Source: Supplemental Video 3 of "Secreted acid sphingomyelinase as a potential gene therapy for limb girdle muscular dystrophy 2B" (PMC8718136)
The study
The authors ask how the secreted enzyme acid sphingomyelinase (ASM) acts on the plasma membrane of muscle cells, including cells from patients lacking dysferlin. They use live imaging of cultured myoblasts to follow several membrane trafficking routes, with or without added purified human ASM.

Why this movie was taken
It is the untreated (no added ASM) condition of the CLIC/GEEC endocytosis assay. The opening title card reads "GPI-GFP Membrane Internalization (CLIC-GEEC Endocytosis - Untreated)". The cell expresses GPI-GFP, a GFP-tagged membrane-anchored protein used to mark this clathrin-independent route; it is shown in greyscale, brighter meaning more GPI-GFP. It is probably a mouse C2C12 myoblast, but the file does not say; human myoblasts were also used. According to the methods, it is a single confocal plane through the middle of the cell body, one frame per minute for 20 min. Single panel; printed clock, reading 00:18:57 at the end; scale bar 10 µm.

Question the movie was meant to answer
Without added enzyme, where is GPI-GFP in the cell, and does its signal at the plasma membrane or elsewhere change over about 20 min?

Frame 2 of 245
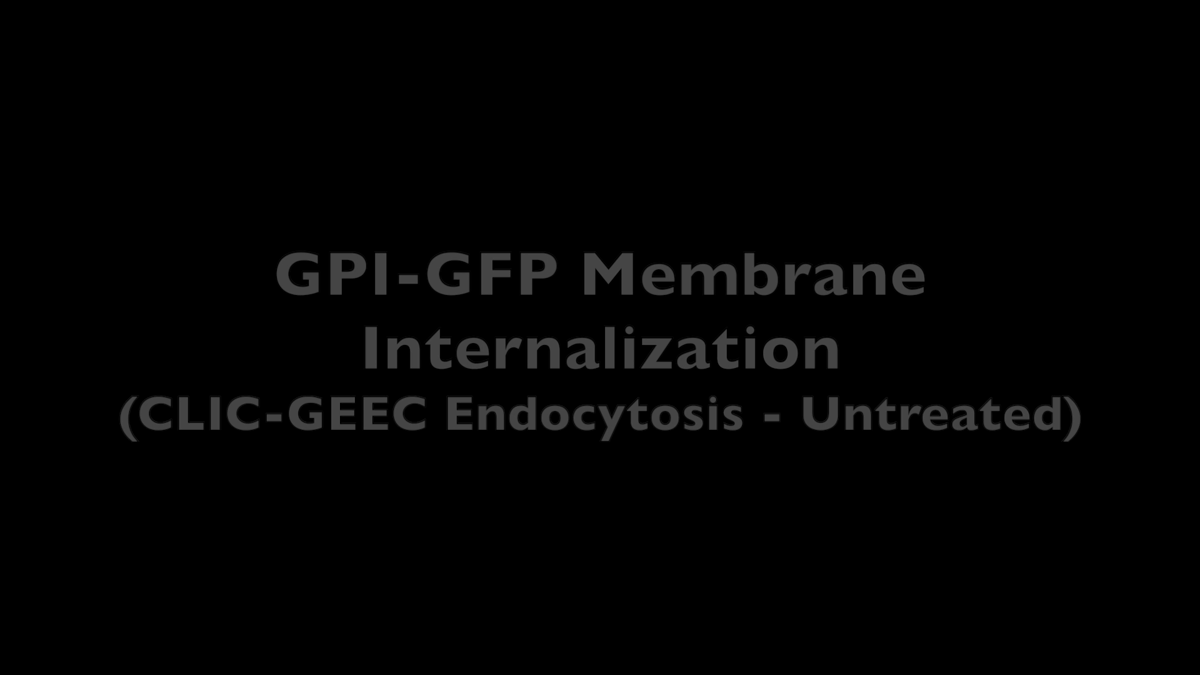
The system is the plasma membrane of a cultured myoblast and the traffic that continually renews it. GPI-GFP sits in the outer leaflet, held only by a glycolipid anchor, so with no cytoplasmic tail it cannot bind clathrin adaptors directly. In other cells, much of such cargo enters through CLIC/GEEC endocytosis: Cdc42 and actin help form uncoated tubules (clathrin-independent carriers), which mature into GPI-anchored-protein-enriched endosomal compartments. Much of the cargo then recycles to the surface, and newly made protein arrives from the ER and Golgi, so a steady surface signal can hide constant exchange. Internal GPI-GFP could therefore be endocytosed or still on its way out.

Secreted ASM cleaves sphingomyelin in the outer leaflet to ceramide, which changes membrane order and curvature and could alter this uptake. Here no enzyme is added, so the cell should show its own resting balance, the baseline for judging treated cells, although any ASM the cell secretes itself may still act. Net uptake would dim the cell edge and brighten internal compartments, but bleaching or focus drift could also dim the edge.

The cell's state is not yet known: this frame is only the title card, naming the GPI-GFP internalization assay and the untreated condition.

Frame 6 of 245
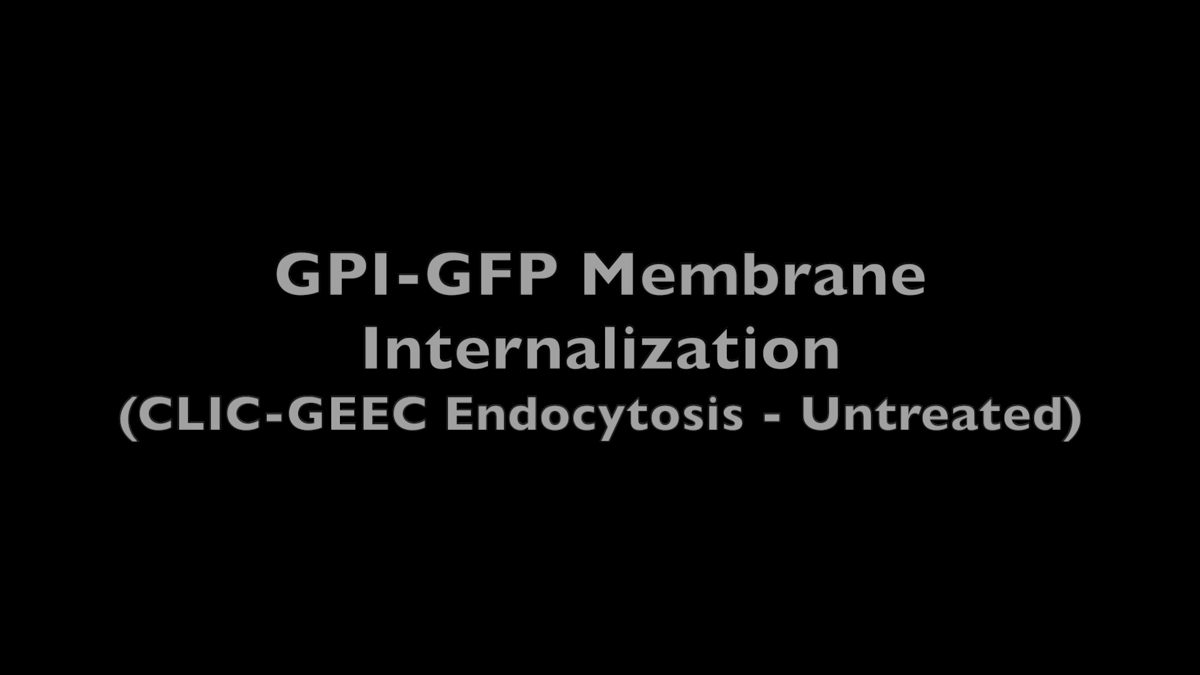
The myoblast has not come into view yet, so these frames say nothing about where its GPI-GFP sits or whether the protein is moving. Only the title text brightens, an editing fade that reports no change in GPI-GFP, and no biological time has been recorded.

The balance between uptake, recycling and new delivery in the resting cell therefore remains untested. The first cell image will matter most as the starting point: the split between plasma membrane and internal GPI-GFP there is what any later loss at the edge or gain inside must be measured against. A single starting image cannot separate endocytosed protein from protein still leaving the Golgi, since both would be fluorescent.

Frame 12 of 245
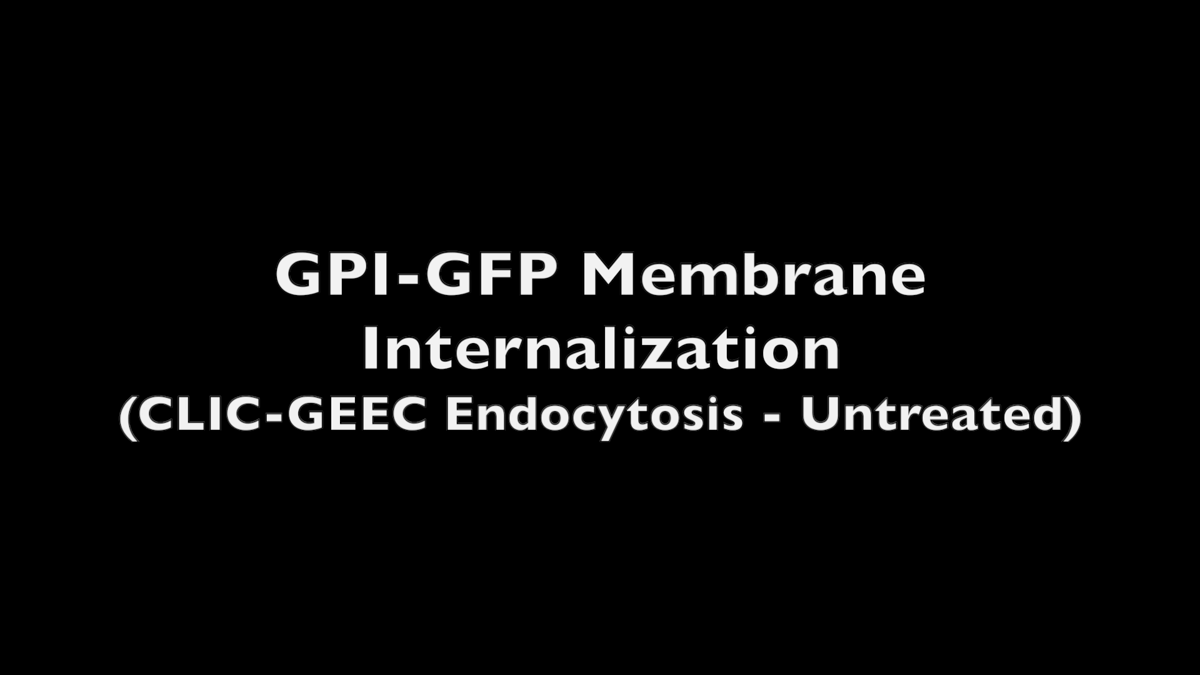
The myoblast is still out of view: only the title card is shown, now near full brightness, so this interval tells us nothing about GPI-GFP at the surface or inside the cell. No biological time has passed, and the resting balance between uptake, recycling and delivery remains untested.

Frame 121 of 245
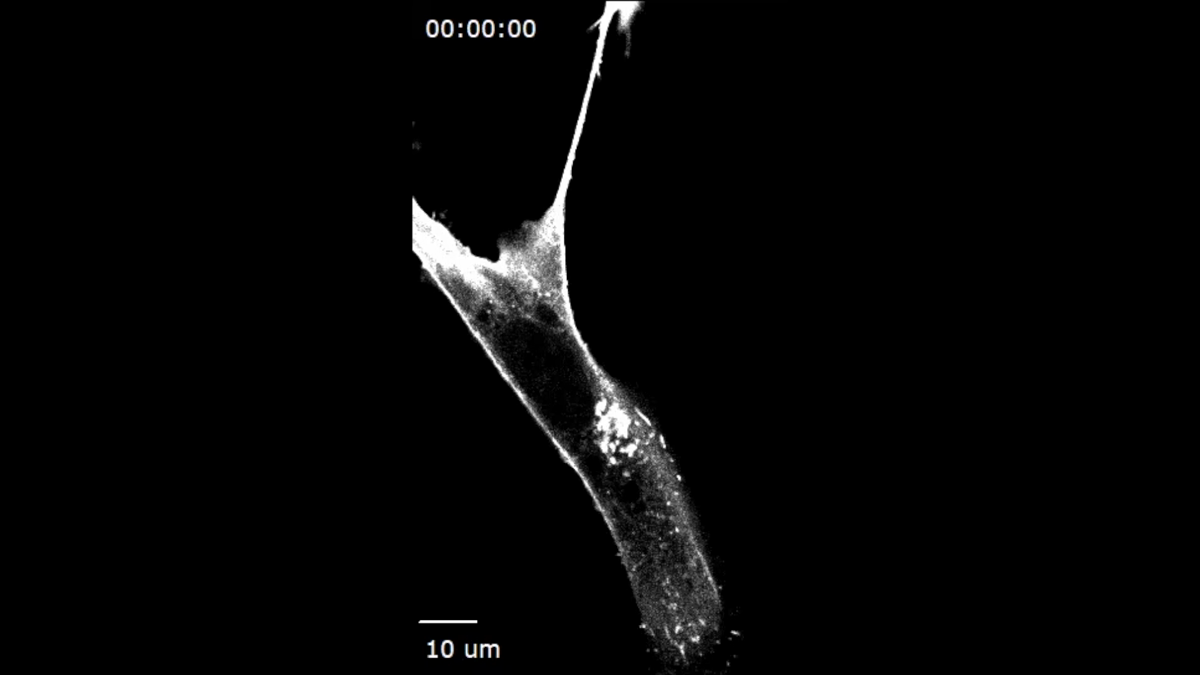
The untreated myoblast starts with GPI-GFP already divided between its surface and internal membranes, so its trafficking was under way before the clock began at 00:00:00. The protein traces a sharp plasma membrane along the flank opposite the internal cluster. On the cluster side the outline turns diffuse beyond the nucleus, probably because the surface slopes through the optical section. GPI-GFP is excluded from a large oval that is probably the nucleus.

Beside this nucleus, at the end away from the branching processes, bright bodies form a tight cluster. That position suits the Golgi or pericentriolar recycling endosomes; newly made GPI cargo can pass through Golgi-associated recycling endosomes too (PMC7202783), so one image cannot tell inward from outward traffic. Puncta scatter beyond it toward the far tip. Rods up to about 4 µm long lie along the nearby sloping edge and could be tubules or folds of the surface.

The thin process and flattened branches are the brightest surface regions, probably because upper and lower membranes fall within one section there. They are saturated, as are the cluster core and much of the cluster-side flank by the nucleus, so the opposite flank and the dimmer puncta are the better places to judge change.

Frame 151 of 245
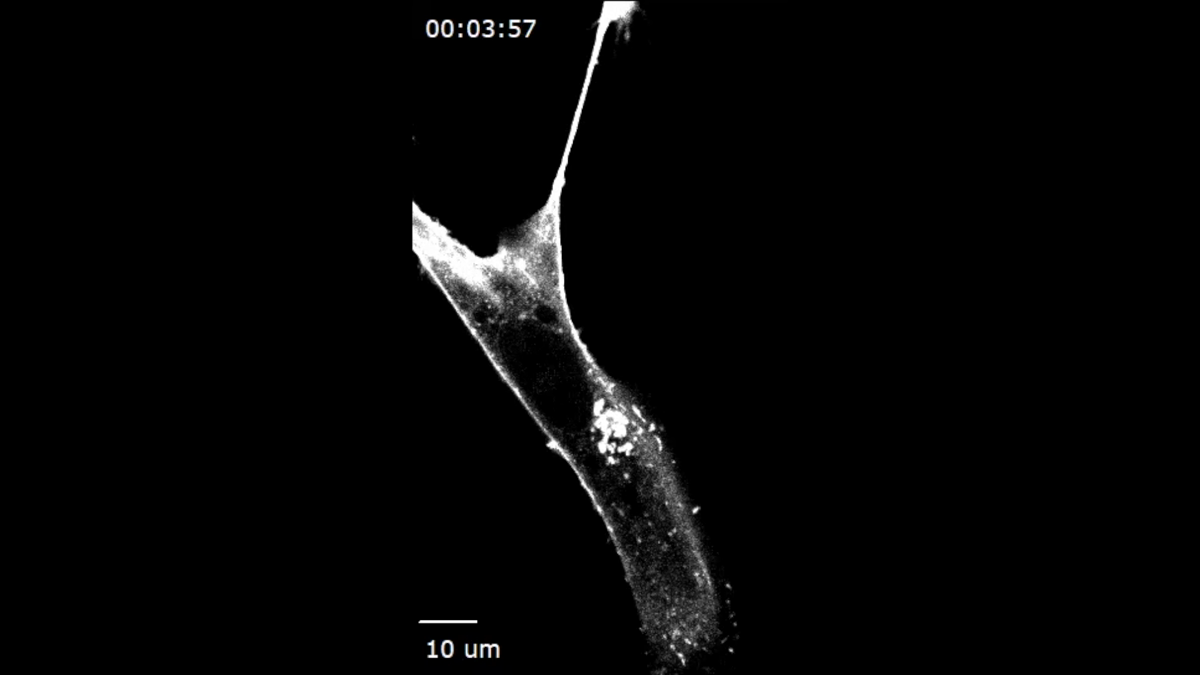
The untreated myoblast keeps most of its GPI-GFP where it started over these four minutes, with only a slight surface loss. The flank opposite the cluster stays sharply marked but dims by about a tenth beside the nucleus, while its stretch toward the far tip holds steady. The cluster keeps its place and bright area with only small rearrangements. So a small local loss has no visible internal gain to match it, and bleaching or a tilt in focus could explain it.

Between the cluster and the nearest edge, GPI-GFP structures change from minute to minute: a rod about 4 µm long gives way to several shorter rods and puncta by 00:01:57. If these are tubular carriers, microtubule motors probably move them; but they lie along the sloping surface, so they may equally be membrane ridges. At one frame per minute, fission, turning and departure from the optical plane look alike, and inward and outward traffic cannot be separated.

The surface itself is being remodelled too. A fine projection reaching into the cleft between the branches at 00:00:57 is gone by 00:02:57, while a small protrusion grows on the flank opposite the cluster and persists. Actin probably drives both, with GPI-GFP simply lining the moving membrane.

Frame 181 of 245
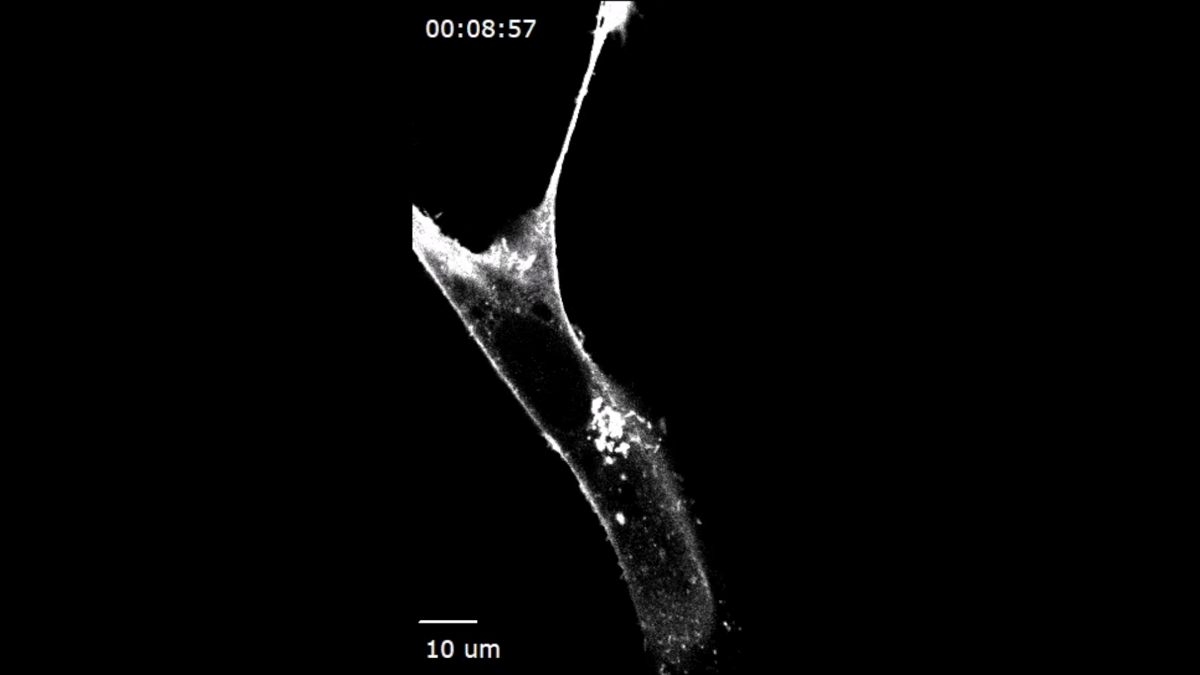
The myoblast goes on losing GPI-GFP slowly from part of its surface while its membranes near the cluster reorganize. Beside the nucleus, the flank opposite the cluster is now nearly a fifth dimmer than at the start, but its stretch toward the far tip and the cluster have hardly changed. Uneven loss means uniform bleaching is not the whole story; focus tilt or local redistribution may contribute.

By 00:05:57 a winding thread reaches from the cluster toward the nearby cell edge. It stays connected to 00:08:57, becoming beaded at its end, and a second strand extends below it from 00:06:57. Just beyond the diffuse edge, a separate rod keeps changing shape. Tubules like the threads suit recycling endosomes or Golgi-derived carriers, but surface folds would look similar here; individual CLICs would be too small to resolve.

Between the cluster and the far tip, a dim curved strand at 00:04:57 is replaced by a compact bright body at 00:05:57, about 2.5 µm long by 00:08:57, which then barely moves. A tubule may have condensed or fused into an endosome, though entry into the optical plane would look the same.

At the branch junction, short ridges strengthen as the surrounding membrane dims, probably actin-driven folds. The earlier flank protrusion flattens by 00:06:57, and a small one rises on the cluster-side flank beside the nucleus at 00:08:57.

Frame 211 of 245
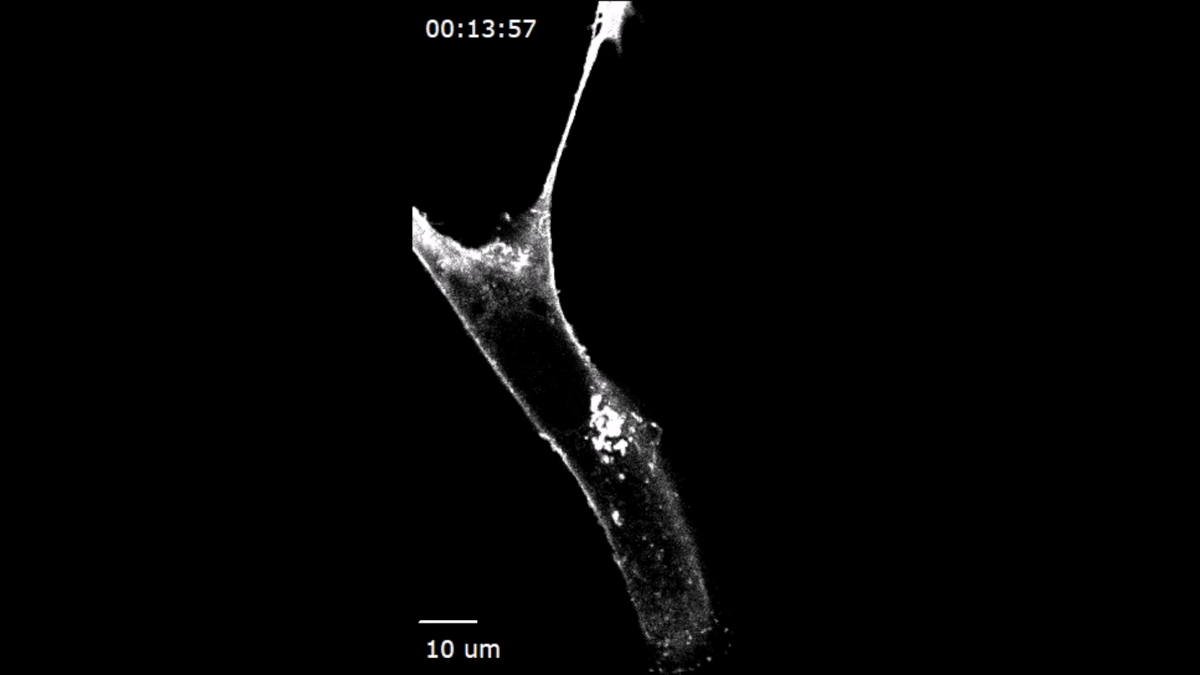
The myoblast now looks clearly dimmer at its surface, continuing a loss that began in the first minutes. The flank opposite the cluster is down by about a third beside the nucleus, and only in this interval does its stretch toward the far tip begin to fade; the flattened branch fades as well. The perinuclear cluster does not expand, but its unsaturated fringe and a small separate body beside it hold their signal far better than the flanks. Bleaching alone should dim them all by a similar fraction, so either focus is changing across the cell or GPI-GFP is kept or replaced inside. The movie cannot decide.

Membranes by the cluster keep remodelling. At 00:09:57 the threads form a ring-like mesh, and a strand several micrometres long takes shape along the nearby edge; it is still there at 00:13:57, when the upper thread has shortened. The compact body toward the far tip lengthens, then looks lobed from 00:12:57, perhaps an endosome dividing or two touching.

Small gaps open in the flared end of the thin process around 00:11:56, so that membrane sheet is being reshaped too. At the edge beside the cluster, GPI-GFP outlines a loop about 2.5 µm across at 00:13:57. It may be a bleb or folded ruffle; one frame cannot establish engulfment.

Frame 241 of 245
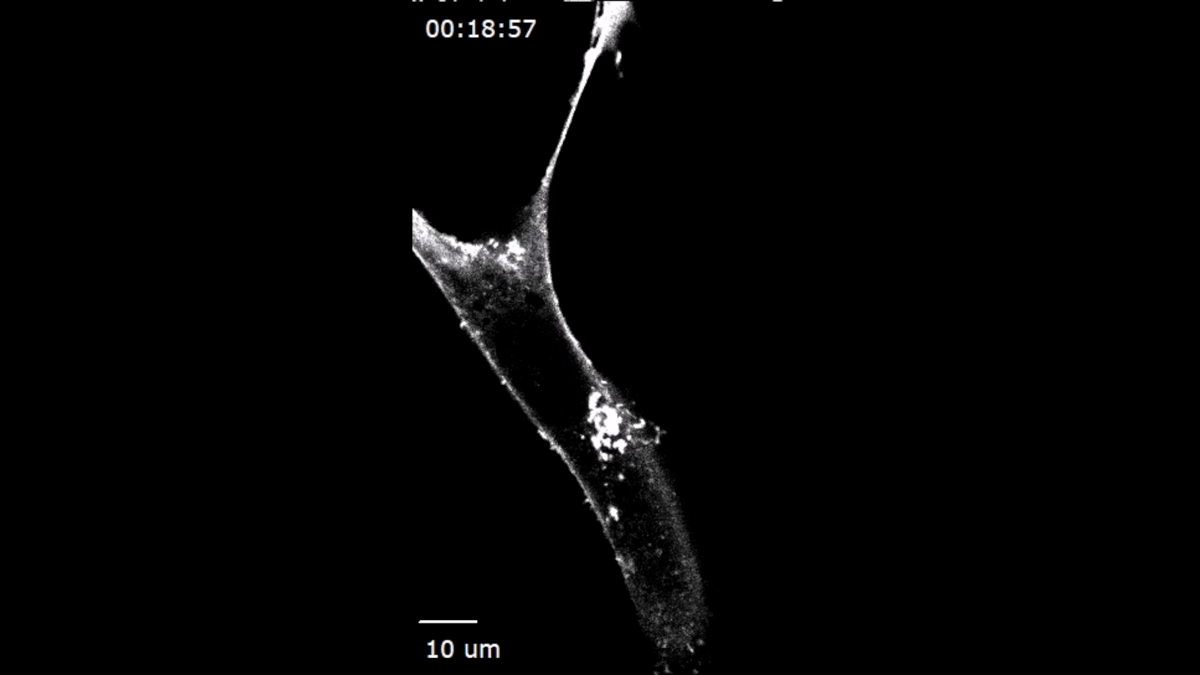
The untreated myoblast ends the recording with GPI-GFP still split between surface and interior, and with no bulk internalization. Beside the nucleus, the flank opposite the cluster has lost about two fifths of its starting signal, and puncta toward the far tip are fainter and fewer. The cluster keeps its extent, and small unsaturated bodies beside it hold or gain signal. Bleaching probably contributes but does not explain this unevenness alone; a focus change or a slow net shift inward remains possible. Early fluid endosomes of this pathway are mildly acidic in fly cells (PMC2728541), and GFP dims in acid, so some uptake could also go unseen.

The loop beside the cluster does not close and disappear. Its dark pocket remains while bright rods change around it from 00:14:57, and by 00:17:56 GPI-GFP outlines it again, now about 5 µm long and reaching past the former cell edge; it is still open at 00:18:57. A persistent ruffle or fold fits better than a completed engulfment. The neighbouring edge strand fades.

The body toward the far tip turns diffuse from 00:14:57 and is compact again at 00:18:57. Small projections on the flank opposite the cluster, beside the branch-side end of the nucleus, persist from 00:15:57, probably actin-supported. This cell therefore offers a baseline of active membrane remodelling with slow, partial surface loss.

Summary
GPI-GFP marks the myoblast's outer membrane leaflet and the internal compartments that exchange with it. In other cells, CLIC/GEEC uptake brings such cargo inward, while recycling and new secretion return it. This untreated cell begins with both pools labelled: a sharp flank membrane, bright flattened branches and a perinuclear cluster, probably Golgi or recycling endosomes. Surface signal fades slowly from the first minutes: the flank opposite the cluster, beside the nucleus, is down about a tenth by 00:03:57, a third by 00:13:57 and two fifths by 00:18:57. Its stretch toward the far tip fades only after about 00:09. Distal puncta also fade, while the cluster keeps its extent and small bodies beside it hold or gain signal. Between cluster and nearest edge, rods change every minute, winding threads form by 00:05:57, a strand lines the edge from about 00:10, and a loop first outlined at 00:13:57 stays open to the end. A compact body appears nearer the far tip at 00:05:57 and persists, at times lobed or diffuse. Protrusions and ridges, probably actin-supported, keep changing. The cell is therefore remodelling its membranes without bulk internalization, although slow or balanced exchange could continue unseen.

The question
Partly. GPI-GFP lies at the plasma membrane, in a cluster beside the nucleus and in scattered puncta and rods, and it is excluded from the probable nucleus; this is clear in frames 121 and 151. Surface signal falls gradually and unevenly, as frames 151, 181, 211 and 241 show, but a distinct membrane outline remains. The cluster does not visibly grow. Uniform bleaching does not fit well, because flank stretches fade on different schedules and unsaturated perinuclear signal barely falls; bleaching plus a focus change, or a slow net shift inward, could each account for this. The movie cannot choose: the cluster core is saturated, one optical plane is sampled, and incoming carriers look like outgoing ones. In the paper's companion movie of one cell given human ASM, the surface outline is nearly gone by about 00:08 to 00:09 while internal puncta remain, far faster than here. That comparison is one cell each, and differences in bleaching or focus cannot be excluded.

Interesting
First, GPI-GFP-positive puncta lie outside the cell margin beside the far tip from 00:00:00 and are most numerous around 00:03:57; none is detectable there in the last three minutes, though some remain beyond the tip itself. They could be retraction-fibre remnants, shed vesicles or out-of-plane protrusions, and general fading may hide the last ones. Confidence in a biological origin is moderate, in shedding low. Z-stacks with a cytosolic dye, and vesicle collection with and without ASM inhibition, would test this.

Second, threads, strands and a loop occupy the same patch between the cluster and the nearest edge from 00:05:57 to the end. This may be a trafficking corridor or a ruffle on the sloping surface; the rods and loop reach beyond the diffuse cell edge, which favours surface folds for those parts. Confidence in the recurrence is high, in the cause low. Faster volumetric imaging with actin, microtubule and Rab11 markers would help.

Third, a compact body replaces a dim curved strand between 00:04:57 and 00:05:57 and stays to 00:18:57 with little displacement while smaller structures turn over. It may be a docked or maturing endosome. Confidence is moderate that it is one structure. Rab5, Rab7 and LAMP1 labelling, with a surface-delivered anti-GFP pulse, would identify it and its source.

